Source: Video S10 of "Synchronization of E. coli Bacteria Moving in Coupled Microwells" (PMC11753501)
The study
The authors confine swimming Escherichia coli (delta CheA strain, described as smooth swimming) in tiny cavities moulded in PDMS (a clear silicone), film them under a microscope, and analyse how they move in cavities of different shapes and sizes, alone or in neighbouring cavities joined by channels.

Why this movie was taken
Most of the work uses single cells in circular wells; this movie uses a different design that can hold several cells. It is an asymmetric doublet: a circular side (left) and a square side (right) joined by a 4 µm channel. There is one panel and no fluorescent marker; this is a transmitted-light image (the paper says phase contrast in one place and bright-field in another). The dark outlines are the cavity walls. Cavities in the study are about 2.5 µm deep. Scale bar 2 µm. No clock is printed; recordings in the study typically had one frame every 0.23 s at 30 °C, but the timing of this movie is not stated.

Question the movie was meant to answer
Where in the doublet are the cells over time, how do they move, and how, if at all, do their movements relate to one another?

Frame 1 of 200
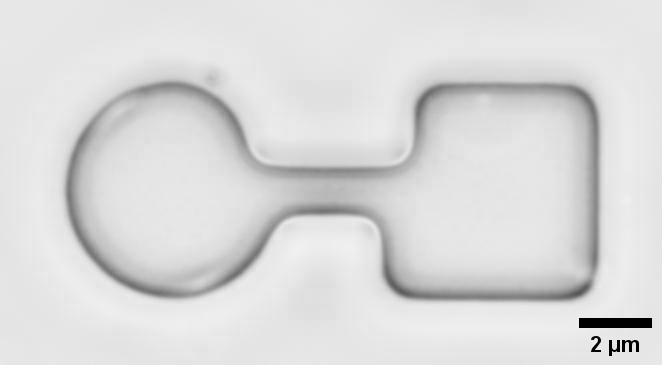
Each E. coli cell drives itself with rotary motors that turn a bundle of helical flagella, while the body counter-rotates. Without CheA, the chemotaxis kinase, CheY is not phosphorylated, so the motors keep turning counterclockwise and the cell runs with almost no tumbles. A smooth swimmer in a cavity only a few body lengths across soon meets a wall, and in other work such cells align with walls and follow them, through steric contact and hydrodynamic drag. The round chamber offers a continuous curved track, whereas the square's corners should force turns or hold cells up. The connecting channel, only slightly wider than a cell body, probably admits cells in single file and could also pass flow between the chambers. The experiment asks how this geometry distributes the cells and whether they influence one another.

At the start, two cells appear to lie along the round chamber's wall, as faint elongated bodies at its upper left and lower right, nearly opposite each other, which fits wall-following. The square has only weak features near its top wall and lower right corner, which may be cells, and the channel looks empty. Flagella are not resolved, and one frame cannot show direction, speed or coordination.

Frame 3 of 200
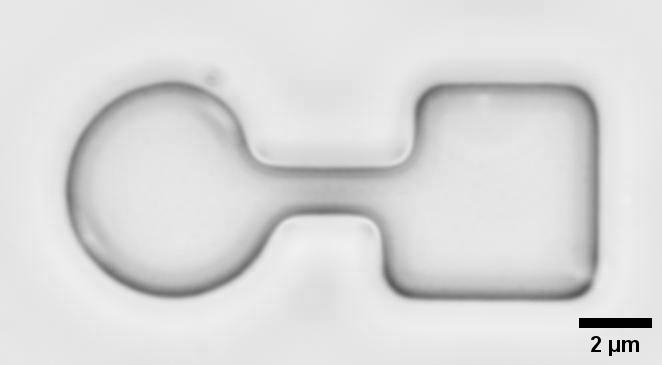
Both cells in the round chamber are swimming along its wall in the same sense, clockwise as viewed. The upper cell has travelled from the upper left, over the top, to the shoulder just above the channel mouth, while the lower cell has passed from the lower right to the lower left. Each covers roughly 30 to 40 degrees of arc per frame and its body stays tangent to the wall, as expected if steady flagellar thrust presses a non-tumbling cell against a curve that keeps redirecting it. This takes the shortest path between frames; a faster opposite circulation is less likely but not excluded.

The pair stays nearly opposite, so their speeds match closely. Flow stirred by each swimmer may help hold the spacing, but equal speeds alone would preserve it over so few frames. The channel stays empty, and the faint square-side features have not moved, so they may be mould marks or immobile cells rather than swimmers.

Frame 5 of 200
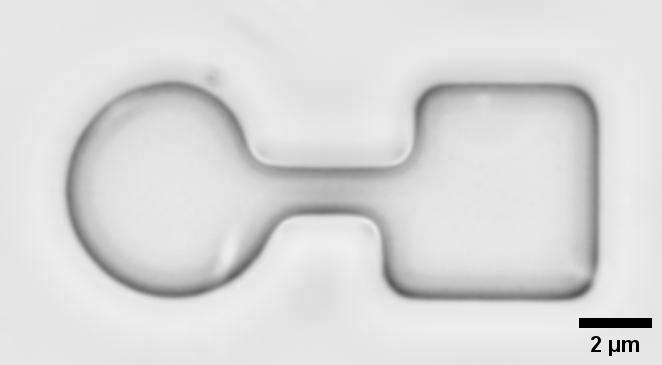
The two cells keep circling clockwise, and the brighter one swims across the channel mouth without entering. It goes from the shoulder above the opening, to the opening itself with its body lying across it, to the lower right wall. Its partner climbs the far left wall to the upper left.

At the mouth there is no wall to turn the cell, so thrust from the flagellar bundle should carry it nearly straight across. Consistent with this, it meets the wall beyond at a steeper angle than the local tangent, with its lower, presumably leading, end against the wall and its rear still clear of it. Contact will probably realign it.

The cells advance about 35 to 45 degrees per frame along the wall, again favouring clockwise swimming, and the brighter one jumps about 65 degrees as it clears the opening. The pair has made nearly half a turn since the start and remains roughly opposite, so crossing the gap has not broken their spacing. That is compatible with hydrodynamic coupling, but also with matched speeds alone. The square-side features remain still.

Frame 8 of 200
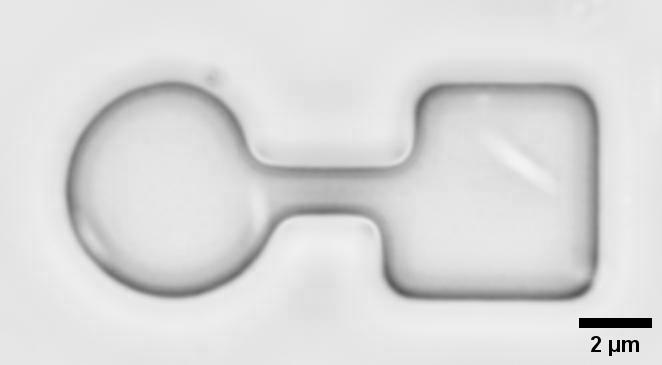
The pair keeps circling clockwise in the round chamber, and now the second cell crosses the channel mouth without turning in. It passes from the top to the shoulder and then lies across the opening, tangent to the missing arc, much as its partner did. The brighter cell has realigned with the wall, so contact did correct its steep approach, and it has run along the bottom to the lower left. The cell at the mouth covers about 55 degrees in one frame, against roughly 30 to 45 along the wall, perhaps because wall drag is lower there. The gap ahead of it has shrunk from near 170 to about 140 degrees, so any coupling does not hold the spacing rigidly.

A third cell now lies diagonally over the square's interior. It did not come through the channel: a faint, defocused streak approached from outside the walls, above the channel, and sharpened as it crossed the upper left corner. It is therefore probably swimming in fluid at another depth, either passing over the square or entering it. The fixed square-side marks are unchanged.

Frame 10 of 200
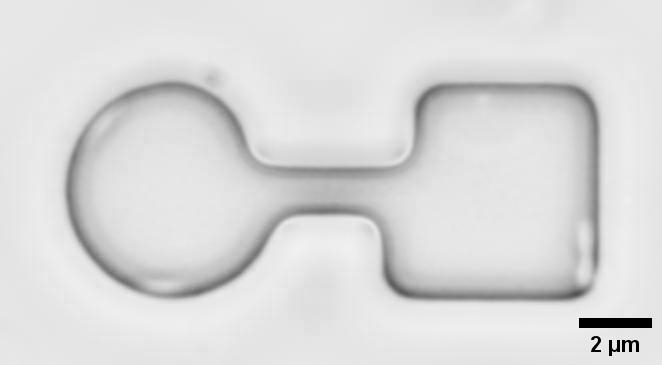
The third cell is now swimming inside the square, because the cavity wall stops and redirects it. It heads diagonally into the right wall, then swings parallel to it, with its front near the lower right corner. This favours entry over my alternative of a cell passing above the square. Its approach across the wall line suggests that the cavity was not sealed there. It covers about 2.3 µm in the first step and nearer 1 µm as it turns, so contact probably costs it speed. The corner mark overlaps its front, blurring its exact extent. It now points clockwise around the square, but its approach angle alone explains that turn.

In the round chamber, both cells still circle clockwise. The cell leaving the mouth goes straight back to the curved wall and along the bottom at about 38 to 43 degrees per frame, hardly faster than its partner's 37 to 39, so the gap ahead of it holds near 130 degrees in these two steps. Most of the fall from about 160 at the start came earlier, when the brighter cell slowed after meeting the wall beyond the mouth and this one then shot across the opening. Any coupling does not yet lock the spacing. The channel stays empty.

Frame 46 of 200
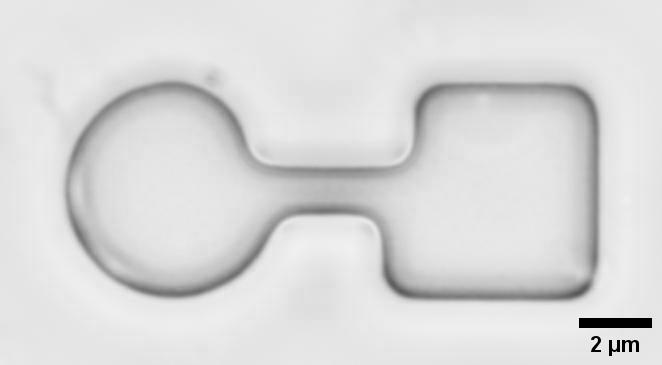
The two cells in the round chamber have closed up to about 45 degrees apart and now swim almost nose to tail as a clockwise train. The follower averaged about 43 degrees per frame against its partner's 38, closed the gap in about 25 frames, and has since kept the leader's pace, about 39, or nine frames per turn. Because it slowed on arrival rather than passing, an interaction now looks more likely than independent swimming. The gap still stretches to about 70 degrees when the leader crosses the mouth, then recovers. The follower may be blocked by its partner's body and flagella, or slowed through flow.

Two swimmers have used the square in turn. The earlier third cell ran clockwise along the bottom wall, rounded the lower corner nearest the channel and climbed to the channel opening. It then slanted over the channel, blurred, and crossed its upper wall undeflected. A second entered across the square's upper wall and followed the right and bottom walls clockwise to the same lower corner. A defocused streak then crossed below the channel and through the round chamber's outline, probably the same cell at another depth. So walls steer cells that are inside, but the cavity does not retain them. The train shows no response.

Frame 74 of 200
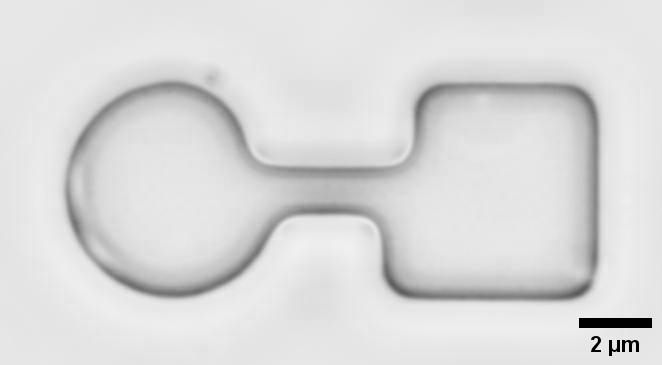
The two cells in the round chamber still travel as a clockwise train, about 40 to 46 degrees apart along most of the wall. They average about 39 degrees per frame and have made three more turns. Their earlier speed difference, about 4 to 5 degrees per frame, would have closed this gap nearly three times over, so this strengthens the case for an interaction.

The spacing is elastic, and the channel mouth sets its rhythm. The gap is near 40 as the leader comes to the shoulder, stretches to about 55 to 70 as it shoots over the opening, then returns to about 40 to 45. The leader tends to slow as it meets the wall beyond, while the follower makes its own fast crossing, so the opening first separates the pair and then brings it back together. The cells are therefore not rigidly joined. With centres about 2 µm apart, the follower probably swims within the leader's unseen flagellar bundle, so steric pushing and flow can't be separated here. Neither cell enters the channel. In the square, one faint, defocused body moves down past the channel-side wall and is gone; otherwise only the fixed marks remain.

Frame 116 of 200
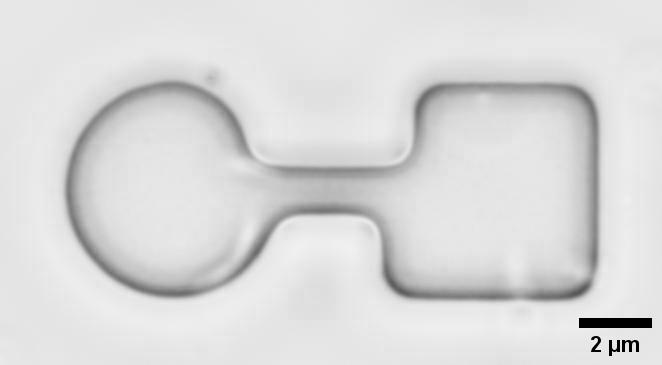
The pair in the round chamber remains a clockwise train, still taking about nine frames per turn, so its association and mean speed have persisted through nearly five more turns. The elastic spacing recurs too. The leader crosses the mouth first, stretching the gap to about 65 to 80 degrees, then the follower crosses in one fast step and the gap falls to roughly 30 to 45 along the lower wall. In one turn the follower left the wall after the mouth, cut across the chamber and met the wall again close behind its leader. In another it lagged to about 60 degrees on continuous wall, then recovered. A restoring process therefore acts after more than one kind of disturbance.

What is new is a third swimmer in the round chamber's outline. It crosses the far wall undeflected, passes over the interior as a blurred body and sharpens at the upper lip of the mouth, pointing into the channel. Both train cells lie along the lower right wall at that moment, so it is neither of them. Its straight path at about 2 µm per frame suggests that it came from another depth.

Two other cells cross the square on straight paths. One left over a corner; the other now overlaps the bottom wall. Neither shows an evident link with the train.

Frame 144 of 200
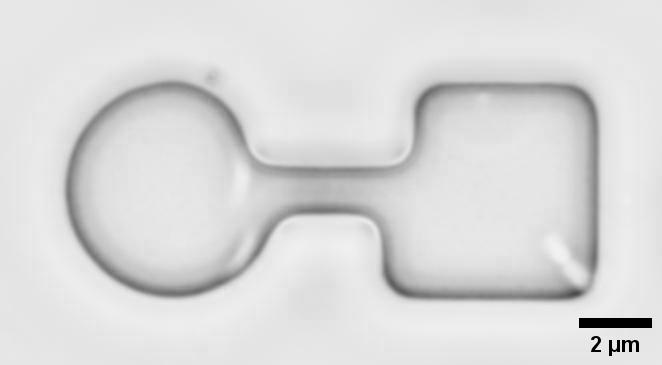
A cell has swum into the square's lower corner farthest from the channel, and the corner holds it up. It first appears as a defocused streak at the upper wall, crosses that wall undeflected at about 2.5 µm per frame, sharpens over the interior, slows to about 1 µm, then hardly moves for the last step. This again suggests entry in depth rather than through the channel. Its body lies along the corner's diagonal, so the two walls probably turn it equally in opposite directions and its thrust presses it in. The hold is so far only a frame or two.

The earlier third swimmer went on along the line of the channel and over the square, at about 2.3 µm per frame. It then crossed the square's far wall as freely as it had crossed the round chamber's, so it was probably at another depth and does not prove use of the channel. Another cell later crossed the square equally undeflected.

In the round chamber, the same clockwise train continues through about three more turns at about 38 degrees per frame, unaffected by that passage. Its spacing now varies from about 30 to 70 degrees. One lag to about 70 opened along continuous wall and then shrank again, which argues against constant pushing. The pair shows no evident response to the arrival in the corner.

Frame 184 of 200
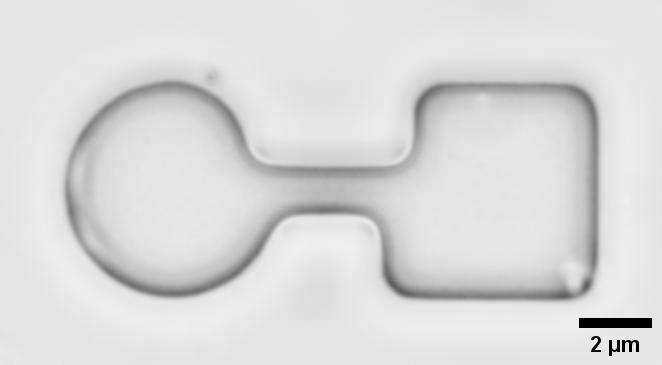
A swimmer has passed through the channel's outline from the square into the round chamber without breaking up the train. It ran along the channel in focus, crossed the round chamber at about 2.6 µm per frame to the upper wall far from the channel, and vanished there. Its path was nearly straight, so it may have gone through the channel or over it. The pair kept its spacing, as it did when defocused swimmers later crossed the chamber, one right beside the follower. It still circles clockwise at about 40 degrees per frame, mostly 35 to 46 degrees apart, and stretches to about 55 to 70 when the leader crosses the mouth. The earlier loosening was thus a fluctuation. The leader slows on regaining the wall while the follower shoots across, which may restore the gap; flow may contribute.

In the square, the corner released its earlier occupant after about six frames. Its body swung clockwise off the diagonal until it faced along the bottom wall, then left as a blurred shape over that wall. So the corner delays a cell only until its body turns. Another swimmer has now entered across the upper side, slowed along the right wall and reached the same corner, where its compact outline may mean that it is tilted in depth.

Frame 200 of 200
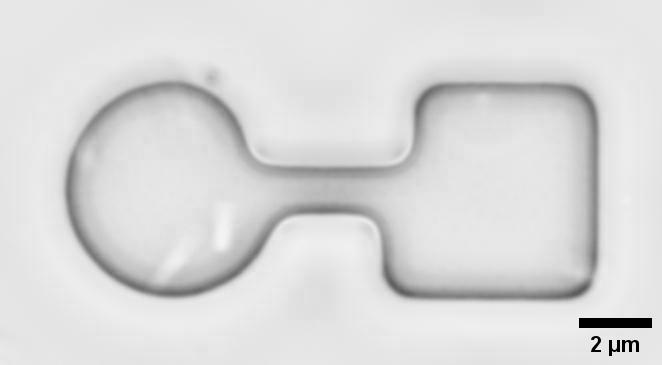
A swimmer comes through the channel from the square, this time clearly steered by its walls, and its arrival coincides with disruption of the train. Defocused near the square's upper right at first, it crosses the interior diagonally, then bends to run along the channel's lower wall. It must therefore be inside the cavity. It emerges at about 2 µm per frame, crosses straight to the far wall, slows there and turns clockwise.

The pair reaches the mouth just behind it. The leader meets the wall beyond the opening steeply and barely advances, while the follower comes alongside on the inner side. Both then lie clear of the wall, and their orientations suggest the follower has overtaken. The newcomer's wake or flagella may have caused this, but the mouth alone has produced stalls and detours, and the previous arrival disturbed nothing. Shortly before, a swimmer had also met the train head-on along the lower wall and vanished, and the spacing held.

The corner's occupant had already left, following the bottom wall clockwise at about 1.5 µm per frame and climbing the channel-side wall. It crossed the channel opening without turning in and vanished at the channel's upper wall, just as the pair does not turn at its mouth. The movie ends before recovery of the pair can be seen.

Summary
CheA-less *E. coli* cells swim without normal tumbling, so walls and openings determine much of their path. Two cells circle clockwise in the round chamber throughout. They start about 160° apart (frame 1); the follower averages about 43° per frame against the leader's 38° and closes to about 50° by frame 25. From then until about frame 198 they form an elastic train, typically 40–46° (about 2 µm) apart and up to 55–80° as the leader crosses the mouth, taking about nine frames per turn. If the usual 0.23 s interval applies, that is roughly 2 s per turn and 8 µm/s. Other swimmers cover about 2 µm per frame, so a faster opposite circulation is implausible.

The square holds only brief visitors. Three follow its walls clockwise for about 6–10 frames each (frames 8–16, 31–39, 182–191) and one is held in a corner for about six (143–148). Others cross undeflected, probably at another depth. Passages along the channel occur near frames 114–120 (outward from the circle), 156–160 and 194–197 (both into it). Only the last visibly bends along a channel wall, so the other two may have passed over.

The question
The movie answers it largely. The round chamber keeps two clockwise wall-followers, while the square empties repeatedly. The two circling cells are related: unequal speeds (frames 1–19) give way to the same mean rate, 39° per frame for both, over about 18 turns. At their earlier speed difference the follower would have lapped the leader about twice. This supports interaction, but cannot separate contact from flow. Coupling between chambers is not shown: visitors to the square cause no evident change, and an arrival in the circle at frames 159–160 leaves the pair intact. The disruption at frames 198–200 follows another arrival and happened once.

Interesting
1. The pair settles near the leader's original speed, as if the follower is held up rather than pushing. The mouth stretches the gap, then the leader slows on the wall beyond while the follower shoots across. I am fairly sure of an interaction, but unsure of its cause; the late apparent overtaking argues against strict single file. Labelled flagella, faster imaging and wells without a mouth would test this.

2. Wall-followers pass openings on both sides: the pair crosses the mouth on every turn, and a square wall-follower crossed the channel's other end without turning in. The swimmer that clearly went through came diagonally across the square's interior. Cells may therefore leave a chamber mainly after losing its wall, which a circle rarely allows. With one clear transit, confidence is low. Counting transits in sealed doublets would test it.

3. The pair and all the square's clear wall-followers turn clockwise, and so do all five cells in three of the study's other movies (one single cell and two pairs). *E. coli* near a solid surface circles clockwise seen from the liquid side (PMC13078776), so flagellar rotation near the floor or roof probably biases the direction. Confidence is moderate; one blurred swimmer briefly ran the other way (frames 188–189). Cells at known depths, and cavities with altered floors or roofs, would test it.

